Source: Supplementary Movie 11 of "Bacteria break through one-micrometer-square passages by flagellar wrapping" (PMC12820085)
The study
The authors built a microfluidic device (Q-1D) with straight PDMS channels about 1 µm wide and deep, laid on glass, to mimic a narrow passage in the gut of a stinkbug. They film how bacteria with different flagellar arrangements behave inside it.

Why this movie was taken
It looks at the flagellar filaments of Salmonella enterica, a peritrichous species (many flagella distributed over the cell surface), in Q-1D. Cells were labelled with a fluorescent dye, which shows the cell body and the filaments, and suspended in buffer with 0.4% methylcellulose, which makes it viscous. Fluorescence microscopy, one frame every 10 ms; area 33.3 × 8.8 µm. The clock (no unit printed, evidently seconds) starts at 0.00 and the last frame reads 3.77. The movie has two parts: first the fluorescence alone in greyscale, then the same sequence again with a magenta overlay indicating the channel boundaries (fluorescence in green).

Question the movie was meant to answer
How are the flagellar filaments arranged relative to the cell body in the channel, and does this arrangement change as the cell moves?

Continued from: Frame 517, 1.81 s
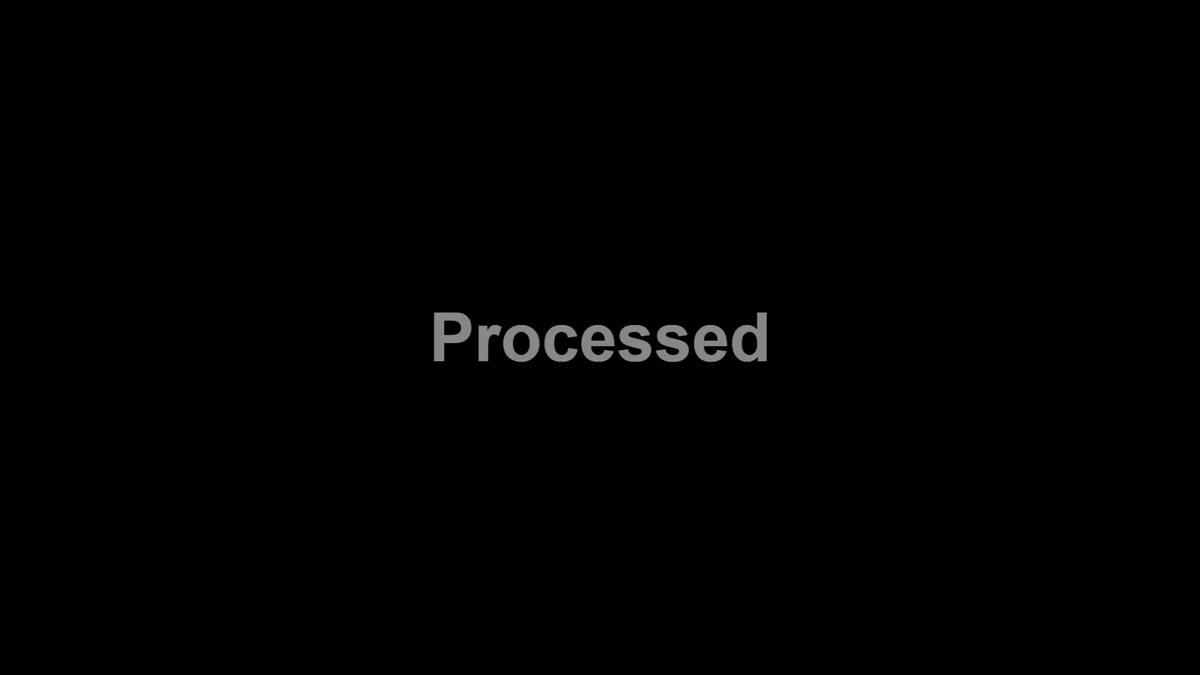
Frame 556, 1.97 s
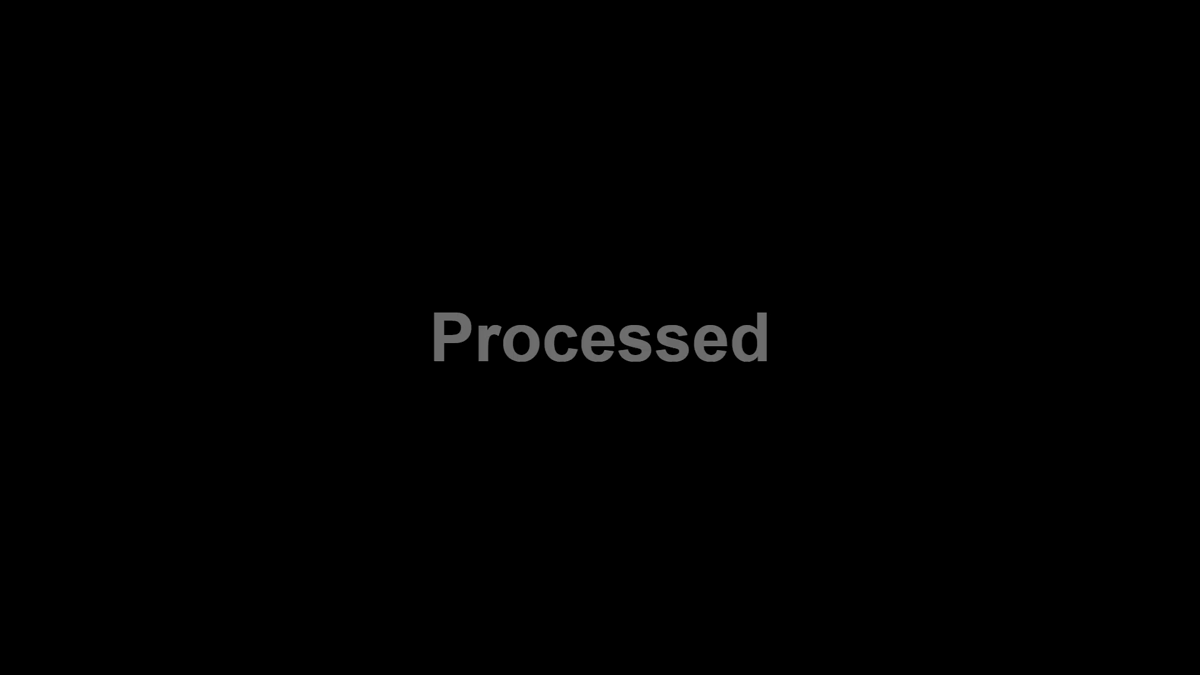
The cell and its flagella are still out of sight, because the title card stays up throughout and is now fading out. This interval therefore says nothing about motor switching, bundling or swimming, and my account stands: a cell pushed by a rear bundle that twice moved its filaments to the opposite pole. The question of confinement also stays open until the channel walls are drawn over the replay.

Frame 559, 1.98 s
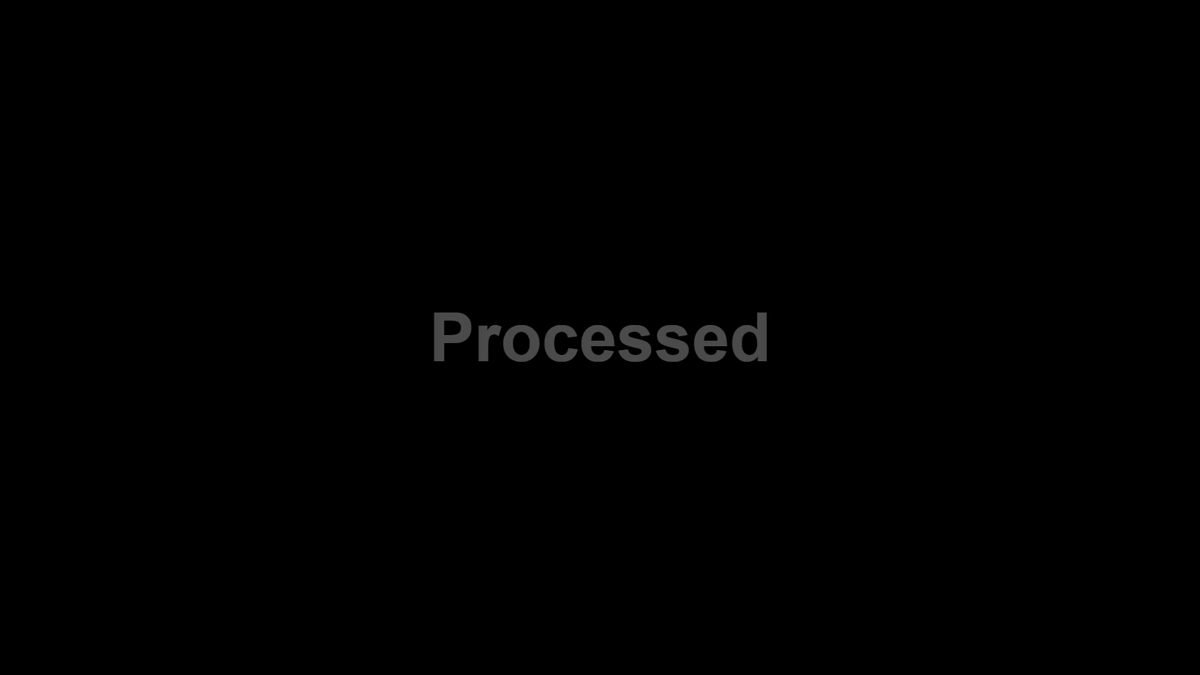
The cell and its flagella remain out of sight, because the title card is still fading and the replay has not begun. Nothing here bears on motor switching, bundling or swimming, so my account does not change. The rear bundle that changes ends at each reversal, and the open question of whether the body lies between channel walls, both wait for the overlay.

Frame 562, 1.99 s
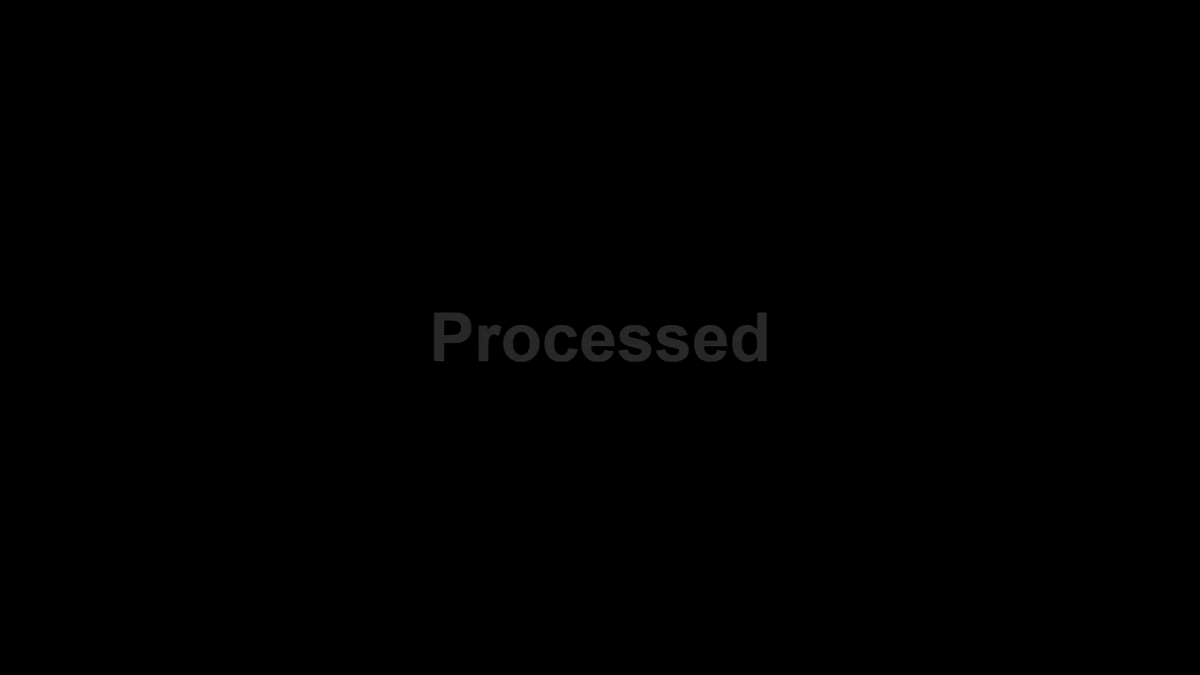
The cell and its flagella are still out of sight, because the title card has only faded further and the replay has not started. This interval therefore adds nothing about motor switching, bundling or swimming, and my account of a rear bundle that twice changed poles is unchanged. Whether the body was confined between walls about 1 µm apart remains untested until the channel outline appears.

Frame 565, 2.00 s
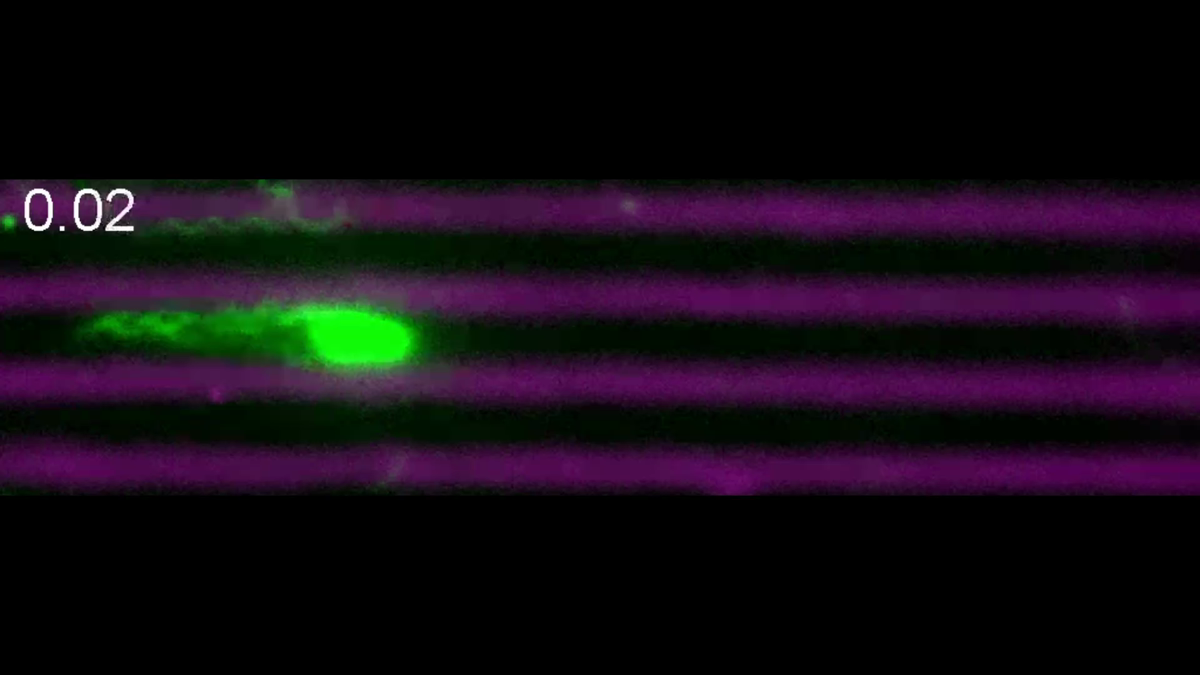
The cell is already inside a channel at the start of the replay, swimming with its flagella bundled behind it. The body, about 2.8 µm long, almost fills a lane roughly 1.4 µm across between the marked walls, though its glare exaggerates the fit. About 6 µm of loose, wavy filament trails within the same lane.

Confinement therefore leaves a rear bundle working here: the body advances about 0.5 µm in 0.02 s, near 25 µm/s, while its slight tilt levels, probably as it wobbles against the bundle. A rod twice as long as the lane is wide should hardly be able to turn around in it, in keeping with the two reversals being flagella re-bundling at the opposite pole.

The bodiless thread lies across a wall from this cell, in and over the neighbouring lane. The 3 to 4 µm splaying seen earlier is more than twice the lane width, so the replay should show whether those strands crossed the walls.

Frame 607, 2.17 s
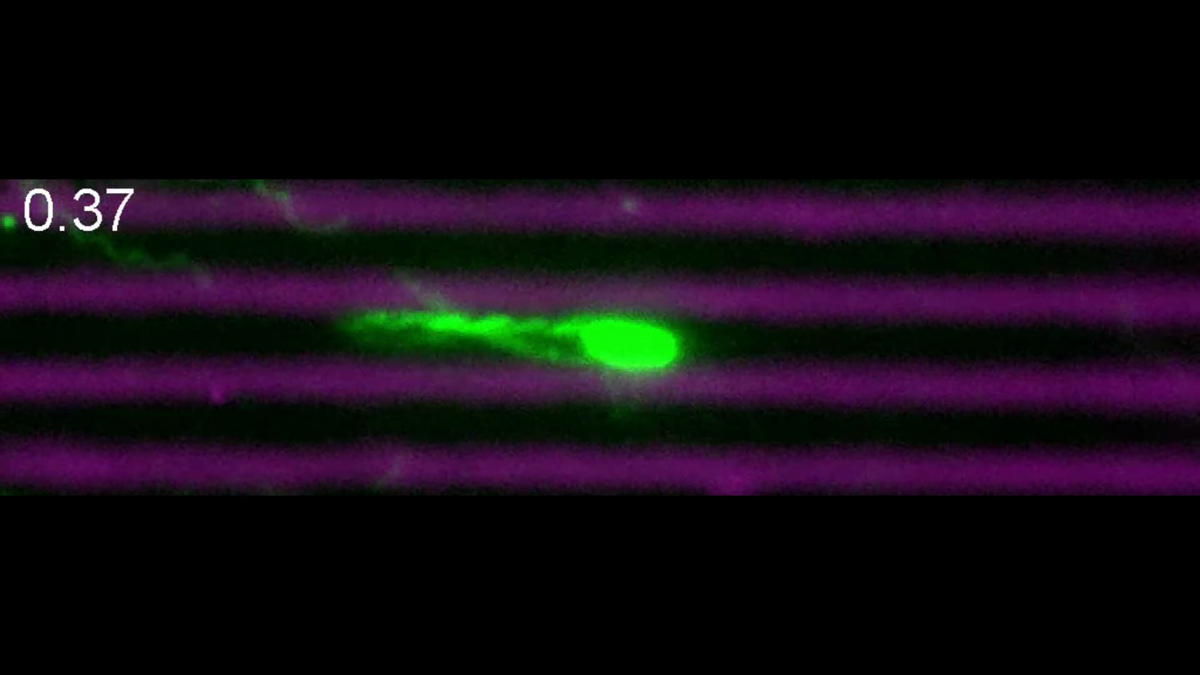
The cell pushes on along its channel behind a flagellar bundle that briefly frays and then regathers. The strands begin to separate by 0.13 s on the clock and spread about 3 µm across at 0.18 s, lying over the walls on both sides of the lane. Over this stretch speed drops from about 24 to 15 to 18 µm/s. It recovers to around 22 to 27 by 0.30 s as the filaments gather, and by 0.37 s most lie in a narrow bundle. A brief motor reversal or loss of synchrony could explain this; the cell never changed heading.

The wide spread is made by the cell's own filaments, not shed thread, yet the body is confined. It stays in its lane, tilting about as far as the walls allow, while thin strands cross the marked walls on both sides. Filaments about 20 nm thick could probably slip into a gap between PDMS and glass that excludes the body, though imprecise wall marking or out-of-focus light could contribute.

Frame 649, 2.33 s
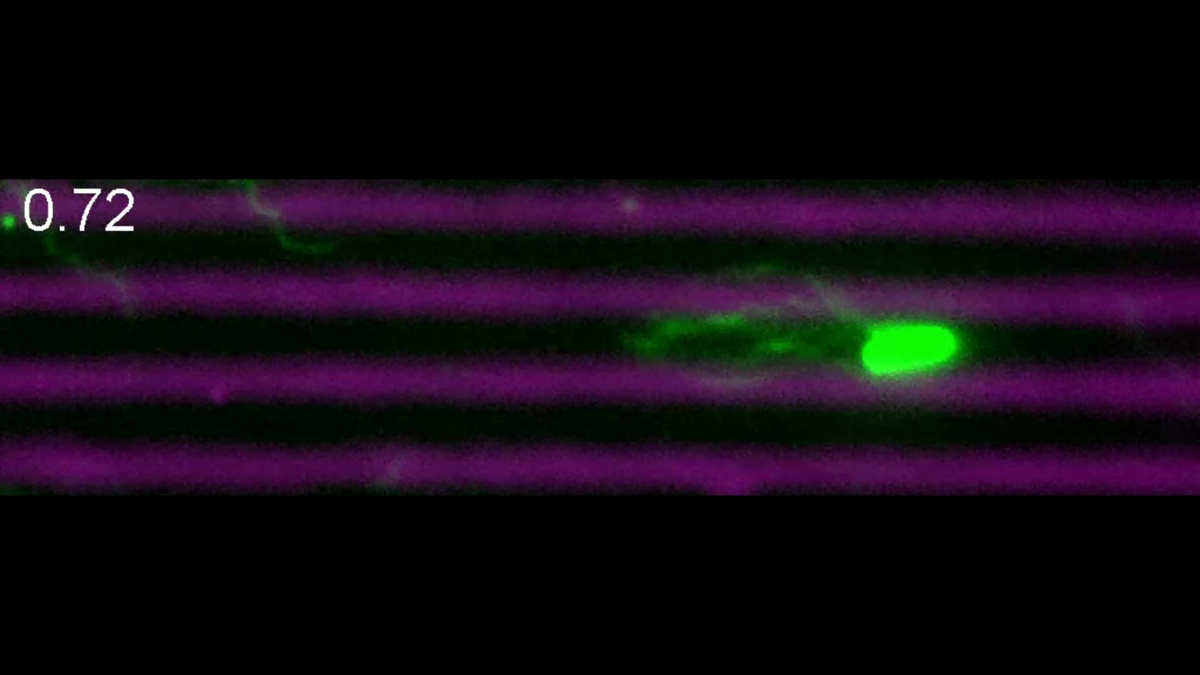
The cell keeps running along its lane while its rear bundle tightens and then loosens, with some flagella spreading over the walls. A filament crosses the wall beside the rear of the body at 0.42 s on the clock and reaches into the next lane; it is hardly distinct by 0.48 s, when the bundle is a narrow strand, soon after speed peaks near 30 µm/s. Filaments then lift from the body's flank. By 0.65 s they arch over both walls, while a looser core stays in the lane and still pushes at about 20 µm/s. Partial desynchrony or a brief motor reversal could cause this, but the cell does not tumble.

The body only rocks within its lane, so the walls confine it more than its filaments. The shed thread also lies across a wall and shifts there, strengthening the case for a thin gap above the glass, though overlay error remains possible. The walls run unbroken here, so the narrow neck that forms behind the body is probably the filament bases regathering, not an effect of channel shape.

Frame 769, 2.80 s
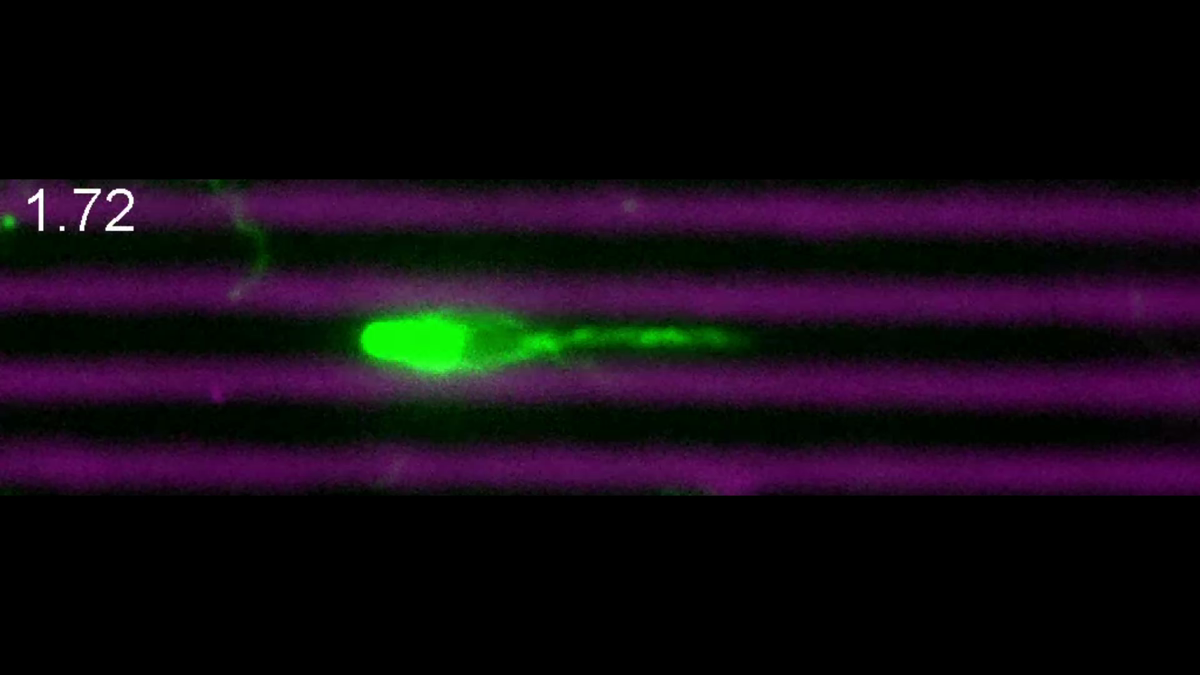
The cell reverses inside its lane by moving its flagella from one pole to the other. This is the first reversal again, now with the walls marked. It ran at about 25 µm/s with a wavy rear bundle until shortly before 0.88 s on the clock and stopped near 0.93 s; by 1.05 s its filaments spread from the former front, some arcing over the near wall, and by 1.22 s they formed a new trailing bundle. Several motors probably switched and switched back. The body leaned about 30° the same way before and after the turning point, its poles overlapping the marked wall edges by only about 0.2 µm. A rod this long could hardly flip in a lane 1.4 µm wide, which agrees with the unbroken tilt in showing that the filaments, not the body, changed ends.

The cell then runs back at a steady 24 µm/s or so. A strand strays over a wall at 1.38 s without obvious slowing, so the filaments still in the lane supply enough thrust. By 1.72 s strands flare around the rear pole and converge about 2 µm behind it into a thin bundle, as expected for flagella rooted along the sides.

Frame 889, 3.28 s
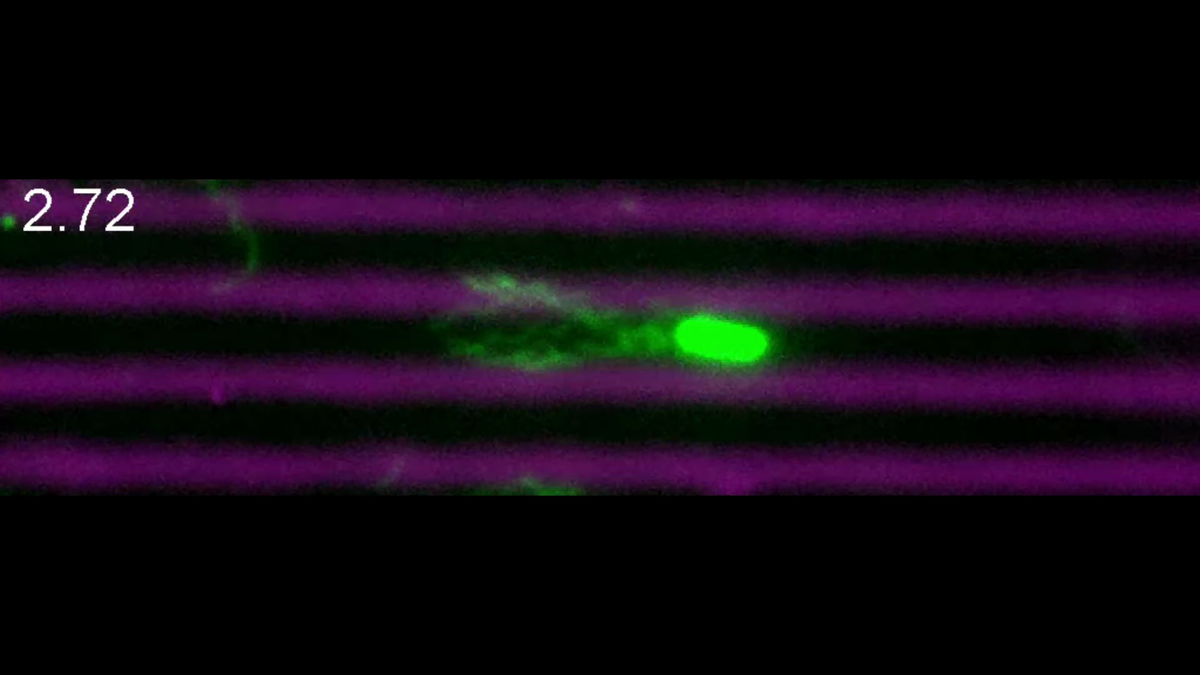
The cell makes its second reversal inside the lane by unbundling its flagella and regathering them behind the opposite pole. It was still advancing at about 16 µm/s when strands arched over both walls at 1.88 s on the clock, and it stopped at about 1.98 s. By 2.05 s it was creeping back at about 10 µm/s, with filaments spread all around the body and some lying in both neighbouring lanes. By 2.22 s a bundle trailed the new rear pole, and by 2.38 s it was a compact wavy strand within the lane, driving the cell at about 20 µm/s. Staggered motor switching probably explains this, though the sense of rotation is not resolved.

The stray strands drew back as the cell left while the shed thread stayed, so most of the earlier 4 µm fraying was attached filament. Their retrieval across a wall also suggests a gap that passes filaments but not the body.

From about 2.60 s the bundle splits again, and at 2.72 s it lies partly over the wall and partly in the lane. Speed dips to about 15 µm/s as the strands first bow out, then recovers above 20 with the split still present.

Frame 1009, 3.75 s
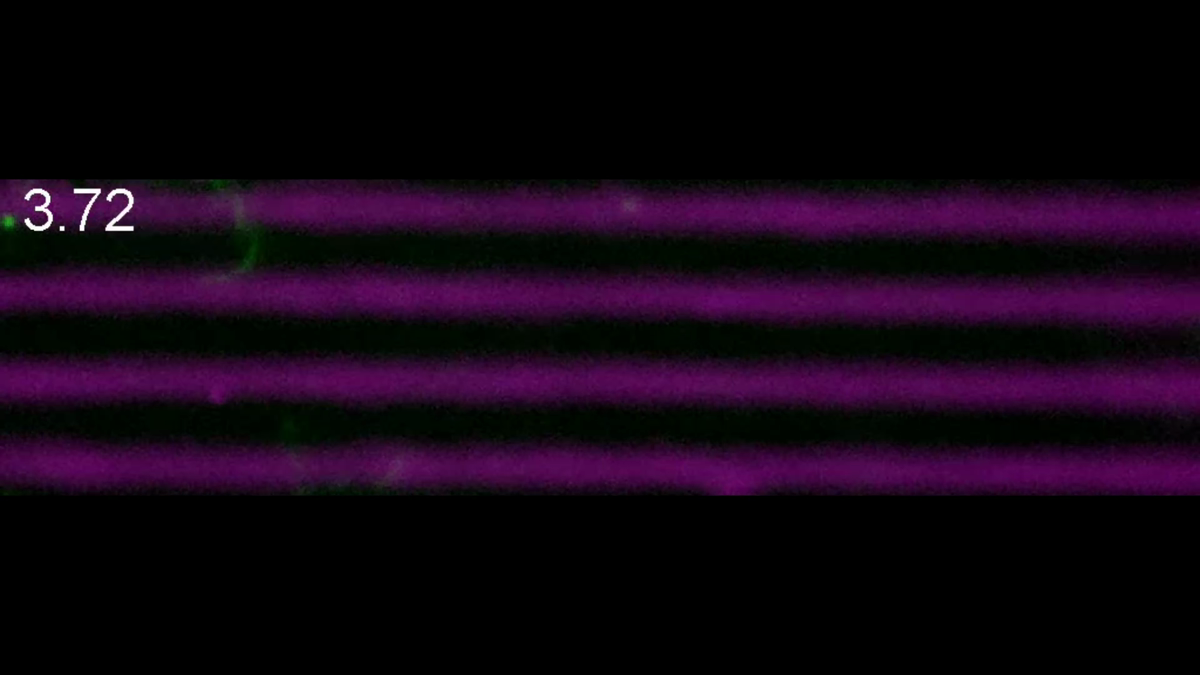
The cell gathers its stray flagella back into its lane and swims out of view with the bundle still trailing, so no third reversal occurs. The strand that lay over the wall at 2.72 s on the clock is largely drawn in by 2.88 s, leaving only a faint trace over the wall beside the rear pole. Speed stays around 20 to 24 µm/s throughout, so filaments that stray over a wall cost this cell little thrust. By 3.22 s the bundle is still frayed but lies almost entirely within the lane.

Another filament, reaching up from beyond the lowest wall, touches that wall between about 2.7 and 3.0 s, crosses it at 3.55 s, extends into the next lane by 3.67 s and is already drawing back at 3.72 s. It probably belongs to an unseen cell in a neighbouring lane. That would make wall-crossing not peculiar to one cell, fitting a thin gap above the glass.

Overall, confinement keeps the body aligned while its flagella stay mainly behind it, swapping poles at each reversal. Filaments pressed against the body would remain hidden in its glare.

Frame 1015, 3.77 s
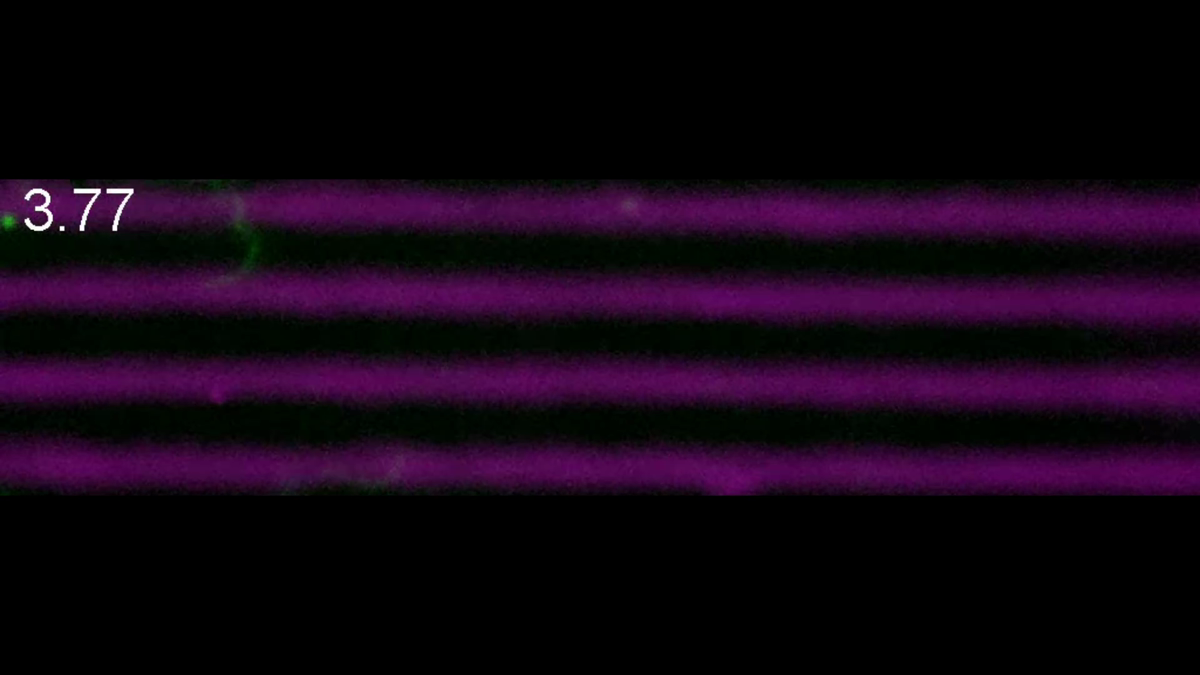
The studied cell has left its lane, and the only active structure is the filament at the lowest wall, which now draws back out of the lane it had entered. At 3.72 s on the clock its end lay inside the lane. It was fainter there by 3.73 s, ended over the wall by 3.75 s, and by 3.77 s lay low along it. A retreat of roughly 1.5 µm in 0.05 s, while the short fragment lying on the same wall stays in place, is more like a motor-driven flagellum sweeping on an unseen cell than passive drift. A tip rotating out of focus could exaggerate it.

This filament crosses the marked wall in both directions within about 0.2 s, again fitting a thin gap that admits filaments, though overlay error remains possible. The shed thread, still draped across a lane and onto both its walls, only flexes slightly, so there is no strong flow in that lane. My account of a trailing bundle that swaps poles at reversals stands.

